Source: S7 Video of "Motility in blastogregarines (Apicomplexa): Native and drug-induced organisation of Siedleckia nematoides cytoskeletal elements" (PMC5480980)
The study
The authors examine movement and the cytoskeleton of Siedleckia nematoides, a single-celled apicomplexan parasite living in the intestine of the marine polychaete worm Scoloplos cf. armiger. They treat living parasites with drugs acting on actin or microtubules and record movement by light microscopy.

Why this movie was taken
It belongs to the actin-drug experiments. Small pieces of host intestine carrying attached parasites were placed in a drop of drug in filtered seawater on a cavity slide. Here the drug is 10 µM jasplakinolide, which stabilises actin filaments and induces actin polymerisation, and the parasites had been incubated for 3 hours. Controls (other recordings) were in seawater or seawater with DMSO. Single greyscale transmitted-light view, no fluorescent marker, no labels in the frames shown. Frame interval, playback speed and scale are not given; many of the 595 frames are duplicates (about 292 distinct).

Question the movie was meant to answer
How do parasites attached to host intestine move, if at all, after 3 hours in jasplakinolide, and what is the form and rate of any movement?

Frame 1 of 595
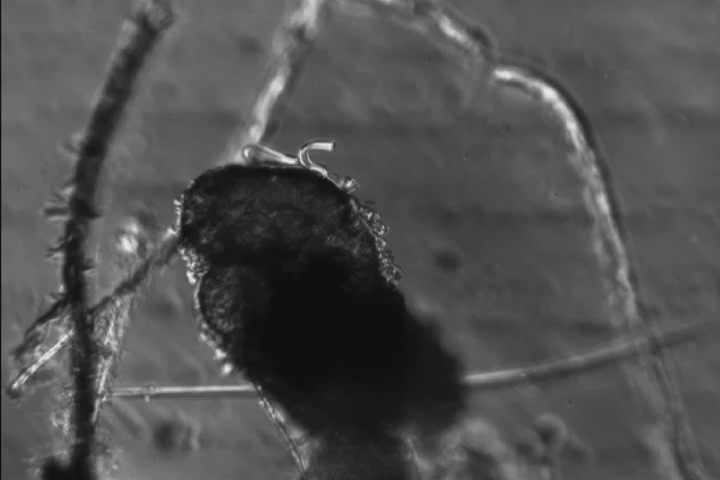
The system is a piece of *Scoloplos* intestine, the thick, opaque mass, with slender *Siedleckia* cells on its upper margin. Two bright, strongly bent profiles are visible there, most likely two parasites, though one folded cell is hard to exclude where they meet. In life the parasite anchors its front end to the gut epithelium, feeds there, and leaves the rest of its body free in the gut lumen. From other work, attached blastogregarines bend and swing actively rather than gliding like many apicomplexans. Their pellicle is underlain by longitudinal microtubules, which could carry or shape bending, while actin and myosin could supply force.

Jasplakinolide locks actin into filaments and drives new assembly, depleting the monomer pool. If bending needs actin turnover, three hours of drug should slow, distort or stop it; if microtubules dominate, bending could persist.

At this moment one cell holds a hook with its free end projecting into the seawater, and the other profile is looped back along the gut surface. The bodies are therefore neither straightened nor visibly broken down, but a single frame cannot tell active bending from a fixed, stiffened posture. Rounded bodies along the gut flanks are probably shed host cells, suggesting the explant is fraying.

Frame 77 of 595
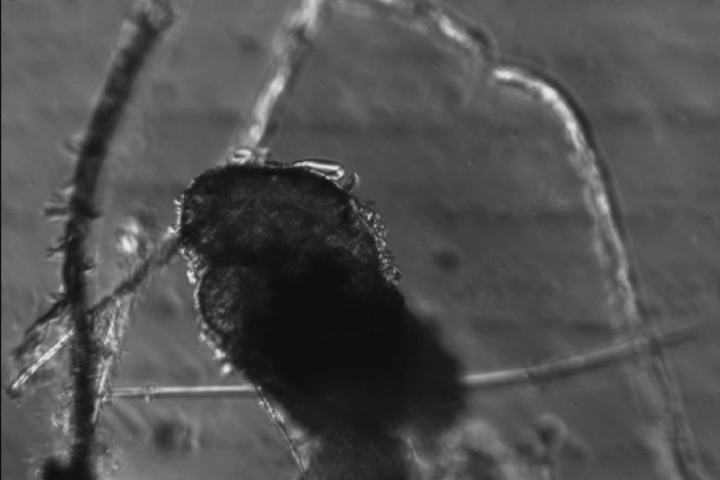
The attached parasites are still bending actively after three hours in jasplakinolide, which rules out a rigidly fixed posture. The opening stillness is a held picture, about 23 frames long, and not a pause by the cells. Once the recording runs, the hooked cell's free part uncurls and lifts away from the gut, sweeps over toward its neighbour and lies down along the epithelium, and by the end the body is folded into a tight hairpin. The neighbour's open loop also shrinks into a compact, partly defocused coil. A small nub on the shoulder of the gut, just beyond the hooked cell, rises late on into a short upright body, so it is probably another attached cell. The gut and nearby fragments hold still, so drift or flow is an unlikely cause.

The hooked cell reverses its curvature rather than simply relaxing, which suggests that shortening shifts from one side of the body to another, probably along the pellicle. Rapid actin turnover therefore seems unnecessary for this bending. Microtubule-based force is one possibility, but myosin could still pull on stabilised filaments, and incomplete drug entry is not excluded. Without timing, slowing cannot be judged.

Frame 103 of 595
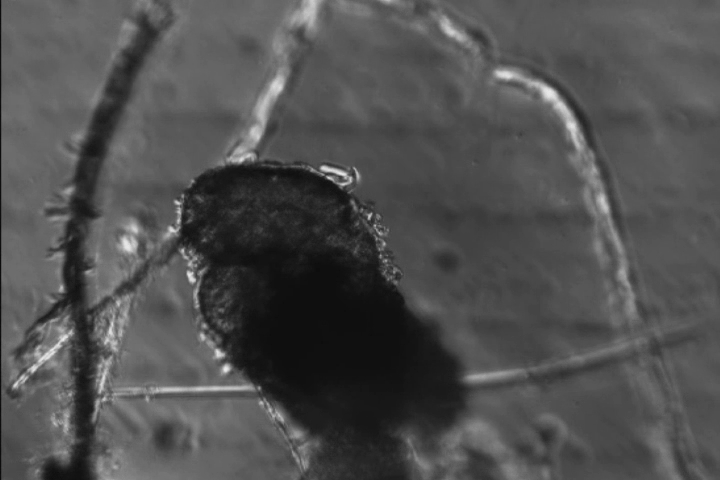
The hooked parasite keeps reshaping its body without letting go of the gut. Its free limb, lying along the epithelium in a hairpin, draws back toward the shoulder of the explant, slowly at first and faster toward the end, when its blunt end lifts clear of the surface. The curve may be shifting along the body, or the limb may be turning out of the focal plane, which would also make it look shorter.

The short body on the shoulder becomes a bright crescent that curls up around the closed end of the hairpin. Its tip stands clear of the long cell, so it is probably a third, smaller parasite moving on its own, pressed close to its neighbour.

The coiled neighbour flattens. Its end on the side of the shoulder cell withdraws, and a compact, bright curve remains at the foot of the fibre, so this cell has swung round and has not detached.

Slow and faster phases within one movement suggest that force is regulated locally along the pellicle. They do not show drug-induced slowing, and they do not separate microtubule-based force from myosin pulling on stabilised actin.

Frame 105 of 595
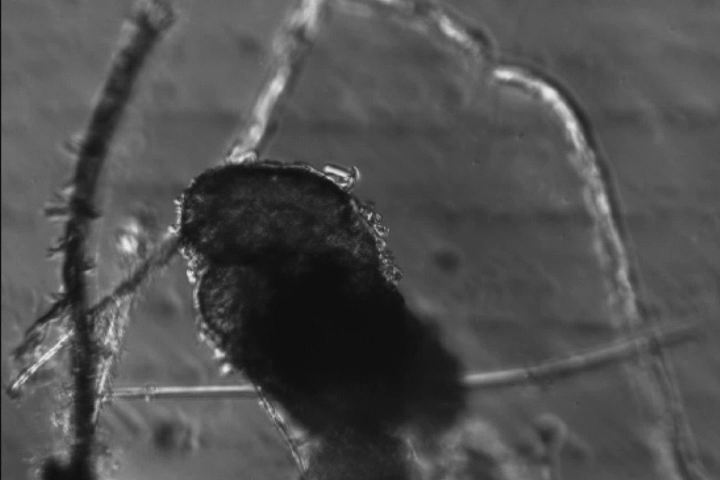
The hooked parasite continues to withdraw its free limb at a steady pace. Over these two frames the blunt end moves about a third of the body's width toward the bend, the same step as in the two frames before. The bend itself closes up slightly, and the tip of the short body beside it leans a little outward. The gut margin and its adhering cells do not shift, so the movement belongs to the parasites. There is no new sweep or reversal of curvature.

A limb that shortens while its base stays put could mean that the bend is travelling along the body, or that the limb is tilting out of the focal plane. This short step cannot separate the two, but its steadiness fits one continuous stroke better than a series of separate adjustments. Over so short an interval, it says nothing about whether jasplakinolide has slowed the cell. The neighbour at the fibre changes little.

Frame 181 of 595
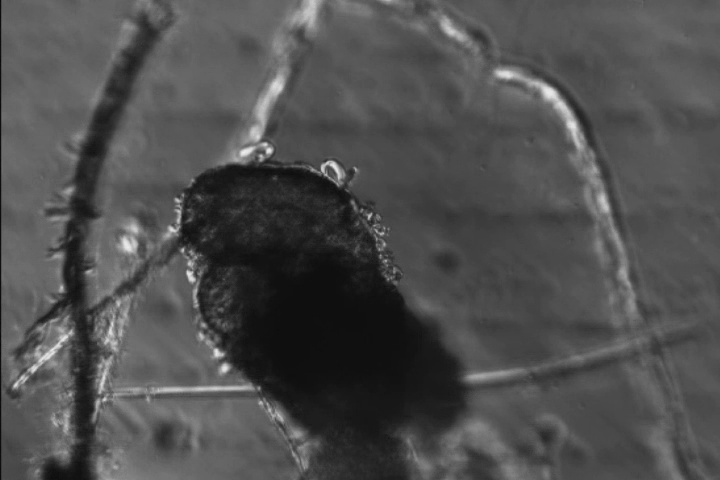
The hooked parasite sweeps its free limb right round its attachment, so its motor machinery still drives movement in three dimensions after three hours in jasplakinolide. The hairpin limb shortens until it is seen end-on as a single bright disc. It therefore points along the line of sight, and the earlier shortening was mostly tilt. The limb then swings to the opposite side and extends down the flank of the explant. After a short hold it is withdrawn in the same foreshortened way, and the body rises into an open loop clear of the surface. Shortening has probably travelled around the circumference of the pellicle, with the anchored end as pivot.

The short body beside it keeps its base on the gut and moves its own tip: it stands up, tips outward over the extended limb, then rises again as the long cell withdraws. This makes a host fragment unlikely and a third parasite probable.

The neighbour lengthens out beside the fibre, then curls into a closed loop. The cells bend differently on a motionless gut, which argues for force generated within each cell. Stabilised actin has not abolished bending, but myosin pulling on it remains possible.

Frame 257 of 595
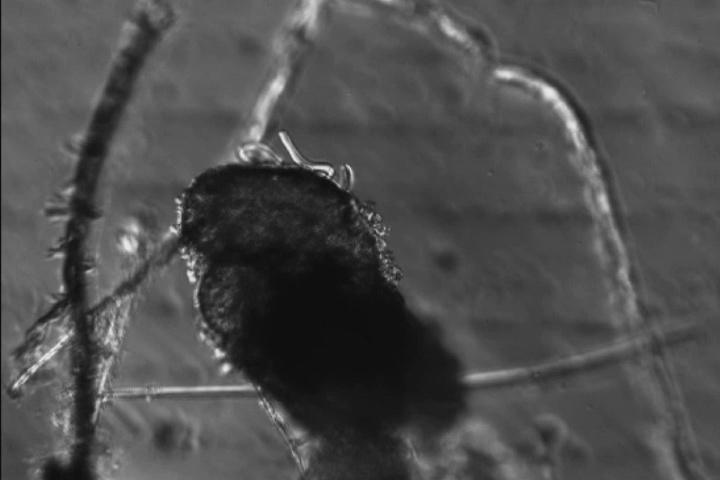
The attached parasites now bend strongly at the same time, each with its own pattern, so three hours in jasplakinolide has left the bending machinery able to form, move and reverse curves. The neighbour beside the fibre opens its loop and rises off the epithelium. It then straightens its free end outward, lies down along the gut toward the other cell, and refolds into a low loop that it largely keeps.

The shoulder cell first widens its loop. Its middle then lies along the gut while the free end turns back the opposite way in an S-like shape, and finally that end swings up into a nearly straight limb above a sharp basal bend. Opposite curves in one body suggest that pellicle tension is set segment by segment, probably with local sliding along the longitudinal microtubules, although myosin on stabilised actin could do the same.

As the shoulder cell's limb swings away, a clear gap opens between it and the short body, which stands alone as an upright hook on its own base. It holds this hook while both long cells move, so it is most likely a third, smaller parasite with its own timing.

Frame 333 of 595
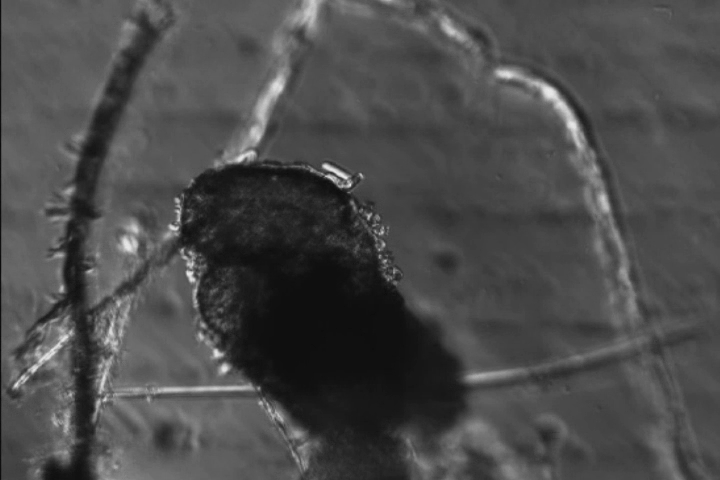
The shoulder parasite switches from a wide reach to a tight fold while keeping its place on the gut, so its bending machinery still reverses direction in jasplakinolide. The nearly upright limb first drops quickly onto the epithelium. The body then folds more slowly into a narrow hairpin with its limbs almost parallel, and at the end the free limb draws toward the shoulder and lifts clear. A fast swing followed by gradual folding suggests that tension changes abruptly in one segment and spreads more slowly through others, probably along the pellicle.

The short parasite unbends from its hook, tilts outward and appears shorter, then straightens up again beside the closed end of the hairpin. Its base stays put and the gut does not move, so this is its own bending.

The neighbour's loop flattens, then shifts to the opposite side of the fibre's foot as a compact, bright curve. All three cells remain motile, but the motor is still unresolved: myosin could be working along stabilised actin.

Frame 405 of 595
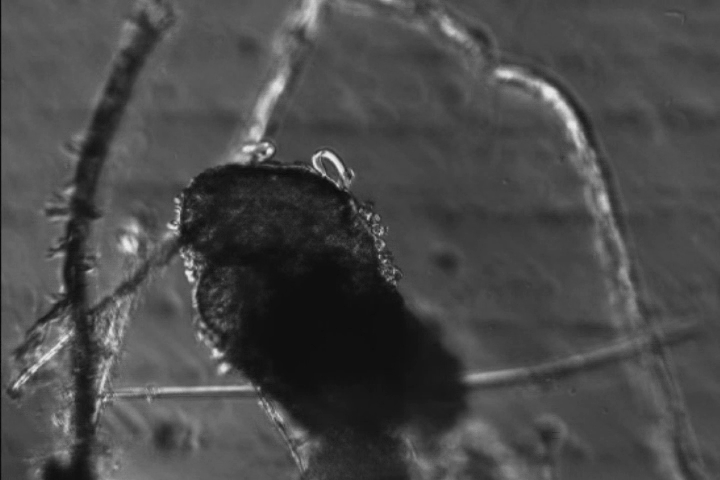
The shoulder parasite completes another round of its sweep, so its motor can drive repeated strokes and recoveries after three hours in jasplakinolide. The hairpin limb turns until it is seen end-on, then reaches out over the opposite flank. The cell draws that limb back more gradually and rises into a tall, open loop. Shortening has probably travelled around the pellicle again, with the attachment as pivot.

The short parasite stands up with its own free tip while the long limb extends past it. In the previous sweep it was tipped outward at this stage, so its movement is not tied to the long cell's.

The neighbour stretches along the fibre, then curls its end into a small loop. The long cells repeat their earlier sequences closely but not exactly: the shoulder cell returns to similar postures after about 210 movie frames, the neighbour after about 220. Different intervals, and the short cell's different posture, show that this is a second real cycle and not replayed footage. Each cell therefore probably runs its own rhythmic bending programme. Without a clock the interval gives no frequency, and the motor remains unresolved.

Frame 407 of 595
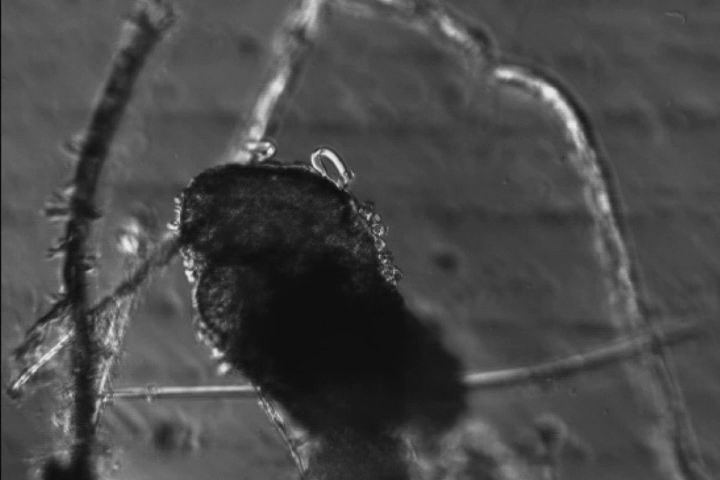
The shoulder parasite is still raising its open loop, continuing the recovery after its last stroke. The outer bend sits slightly higher above the epithelium and leans further toward the neighbour, by about the same step as in the two frames before, while the limb meeting the gut and the adhering host cells stay put. A small, steady change in tension along the pellicle is therefore more likely than a new stroke.

The neighbour's small loop is also opening, as its free end lifts a little at the foot of the fibre. The short parasite beside the shoulder cell changes too, and its tip shows less above the long cell's limb. All three cells are thus in motion at once and none is holding a fixed curve, which argues against stiffness from the microtubules or jasplakinolide-stabilised actin locking them in place. So brief an interval cannot show any slowing by the drug.

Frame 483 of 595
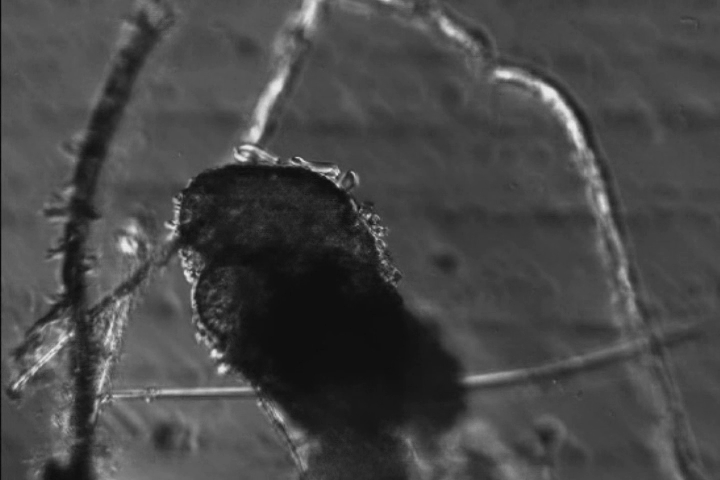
The shoulder parasite runs through another whole-body bend: its raised loop opens outward and becomes S-shaped, and then the free limb stands nearly upright above a basal part lying along the gut. This limb tips toward the neighbour and folds down onto the epithelium, where the posture is almost held. The curve has probably been passed along the body as tension shifts between pellicle segments.

The neighbour's loop enlarges and rises into a hook, then drops toward the shoulder cell, so that their free ends overlap in view, and it refolds into a low, lasting loop. The short parasite stays tipped low and outward for most of the interval and only then curls up into a small hook.

Both long cells repeat their earlier programme, but the pairing has slipped. Last time the neighbour's limb stood up before the shoulder cell's hook reached the same open stage; now it stands up after it. The short parasite, upright at this stage before, is now low. These cells therefore keep separate rhythms, and the cycle is independent evidence of sustained motility in jasplakinolide.

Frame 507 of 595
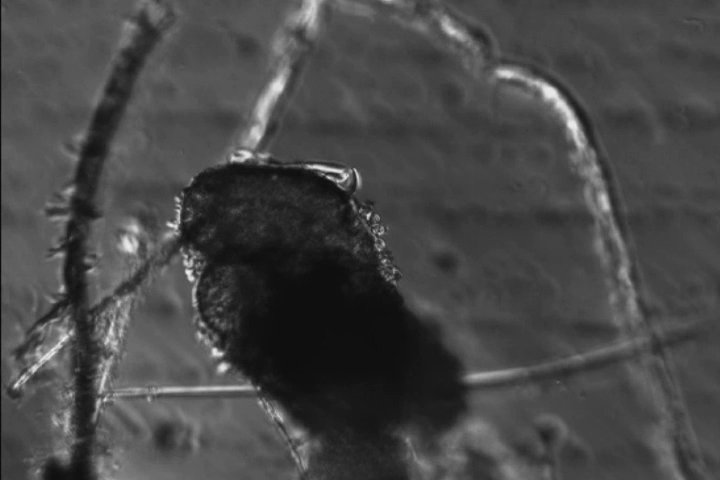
The shoulder parasite is tightening its fold, which suggests that one side of its pellicle keeps shortening while the body stays pressed against the gut. The low, folded body changes little at first, then gradually becomes a narrow hairpin whose limbs run almost parallel along the epithelium toward the neighbour. The short parasite leans outward early on, then straightens into a tall crescent around the closed end of the hairpin, with its tip standing free. In the last cycle it was short and tilted outward at this stage, so it does not follow the long cell's rhythm.

The neighbour holds its loop for most of the interval, then flattens it into a compact curve at the foot of the fibre, either by relaxing or by turning out of focus.

The hairpin and the flattening loop resemble the earlier cycle, while the short parasite's different posture shows that the cycle is new. The bending clearly survives jasplakinolide, but the fold does not reveal the motor behind it.

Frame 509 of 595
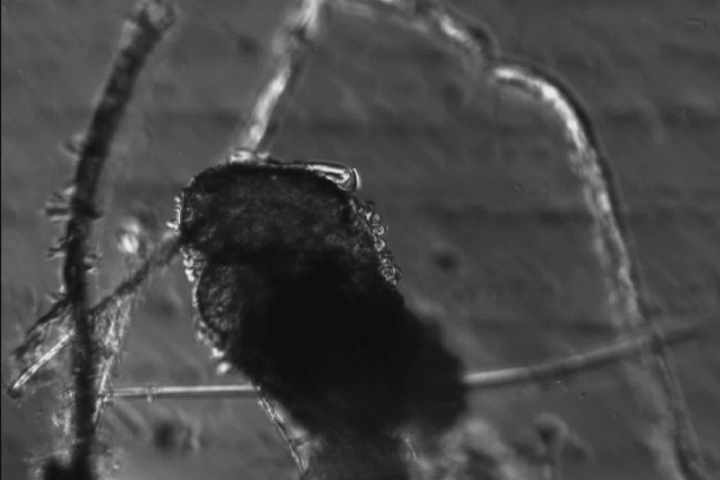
The parasites did not visibly change over this very short interval. The shoulder cell keeps its narrow hairpin pressed along the epithelium, with the short profile still against its closed end, and the neighbour stays as a compact curve at the foot of the fibre. The tightening I described in the last note does not visibly continue here. The fold may be held by sustained tension on one side of the pellicle or by passive stiffness of the microtubules and stabilised actin, or the cell may simply be moving too slowly to register over so few frames.

Because the recording contains many duplicated frames, this stillness cannot be read as a true pause, nor as paralysis or slowing caused by jasplakinolide.

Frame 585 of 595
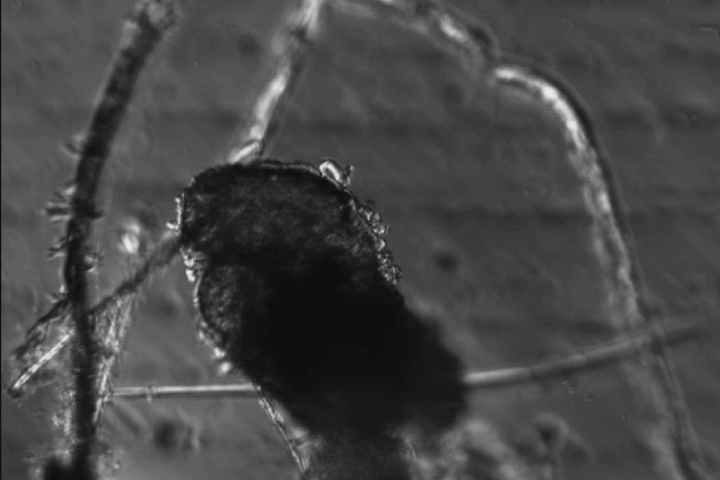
The shoulder parasite unfolds and sweeps through a full reversal, so its motor can still move the free limb around a fixed attachment after three hours in jasplakinolide. The hairpin limb first draws back along the epithelium and lifts clear as a short stub. It then points along the line of sight, seen end-on as a bright disc, before reaching out over the opposite flank. It soon withdraws, and the cell begins to rise into an open loop. Shortening has probably travelled around the pellicle, as in the earlier sweeps.

The short parasite keeps its own tip beside the folding cell: it stands up, tips outward over the extended limb, then rises again. The neighbour's compact curve fades from focus, then lengthens along the fibre.

This is the third time the shoulder cell has made this sweep, about 200 movie frames after the second. The repeats differ in interval and in the short parasite's posture, so the stroke is a stereotyped, self-repeating movement. The movie shows persistent rhythmic bending without gliding or detachment. It cannot give a frequency without a clock, or separate microtubule-based force from myosin on stabilised actin.

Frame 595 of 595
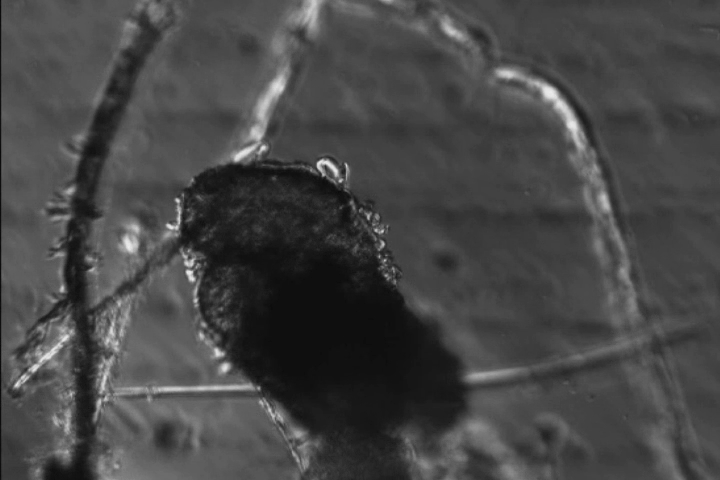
The shoulder parasite is still in its recovery stroke as the recording ends. Its fold rises gradually from the epithelium into a wider, more open loop while its contact with the gut stays put, so shortening is probably still travelling around the pellicle. The short parasite beside it becomes more upright and stays separate.

The neighbour first holds its extended end along the fibre, then begins to curl the tip past the fibre's edge. Bending that starts near a free tip while the rest of the body hardly moves suggests local control of force, although some tilt through focus may contribute.

Both changes match the start of loop formation in the two earlier cycles, so the long cells are still running their bending programme at the end. Overall, attached cells bend and reverse repeatedly after three hours in jasplakinolide, so rapid actin turnover is probably dispensable, if the drug entered effectively. Whether they bend more slowly than controls, and which motor drives them, remain open.

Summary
*Siedleckia* anchors its front end in the worm's gut and sweeps the free body around that anchor, probably by passing shortening around the pellicle. After three hours in jasplakinolide two long cells and one short cell are still moving. The shoulder cell opens from a hook (frame 1, held still for about 23 frames), lies down into a hairpin (77-105), turns end-on (116), reaches over the opposite flank (130-155), rises into an open loop (181) and returns through an S-shape (by 257). The same sequence follows at about 257-405 and again from 407 to the end. The neighbour coils and extends in a cycle of its own, while the gut stays still.

The repeats are real and not replayed footage. Matching postures never give matching pictures, the two long cells have different intervals, and the short cell's posture differs each time. Persistent bending makes rapid actin turnover probably dispensable.

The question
The form is clear: attached parasites fold, reverse, form loops and S-shapes, and swing the free limb in three dimensions without visible gliding or detachment. Frames 1, 105 and 405 show hook, hairpin and loop; 116, 342 and 537 show the limb end-on as it crosses to the other side.

The rate is only partly answered. The shoulder cell repeats every 198-210 movie frames and the neighbour every 216-220, so the rhythm is fairly steady. The study's seawater recording of attached cells shows similar rhythmic sweeping, with one cell repeating about every 4 s by its on-screen clock. If this movie ran at that recording's roughly 26 frames per second, a cycle here would last about 8 s. It carries no clock, and single cells are being compared, so slowing is not established.

In gliding *Gregarina*, 10 µM jasplakinolide stopped movement within 120-140 minutes, depending on species [PMC3849649]. Bending *Siedleckia* still moves at three hours, which suggests a less turnover-dependent motor, although drug entry may differ. The movie does not show that the drug reached its target or identify the motor; myosin on stabilised actin remains possible.

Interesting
1. The two long cells have similar but unequal rhythms. The neighbour's upright limb comes roughly 10 frames before the shoulder cell's hook near frame 221 and roughly 10 frames after it near frame 437. This slip argues for independent oscillators and against tight coupling through fluid or contact. Confidence is moderate, as few cycles are shown. Longer, timestamped recordings of pairs and isolated cells would test it.

2. The shoulder cell bends in opposite directions along one body (about 238-257 and 440-461) and always sweeps in the same order. Tension is probably controlled segment by segment and around the circumference. I am fairly sure of the shape, much less of the mechanism. Three-dimensional curvature maps, with microtubule drugs or myosin inhibitors alone and combined with jasplakinolide, could separate the motors.

3. A short cell beside the shoulder cell bends on its own base with its own tip (82, 231, 360, 507, 595), and does not keep the long cell's rhythm. It is probably a third, perhaps younger parasite, which would suggest that small stages also bend. Confidence is high for a separate motile body and low for its age. Focus stacks and nuclear or tubulin staining would settle its identity.

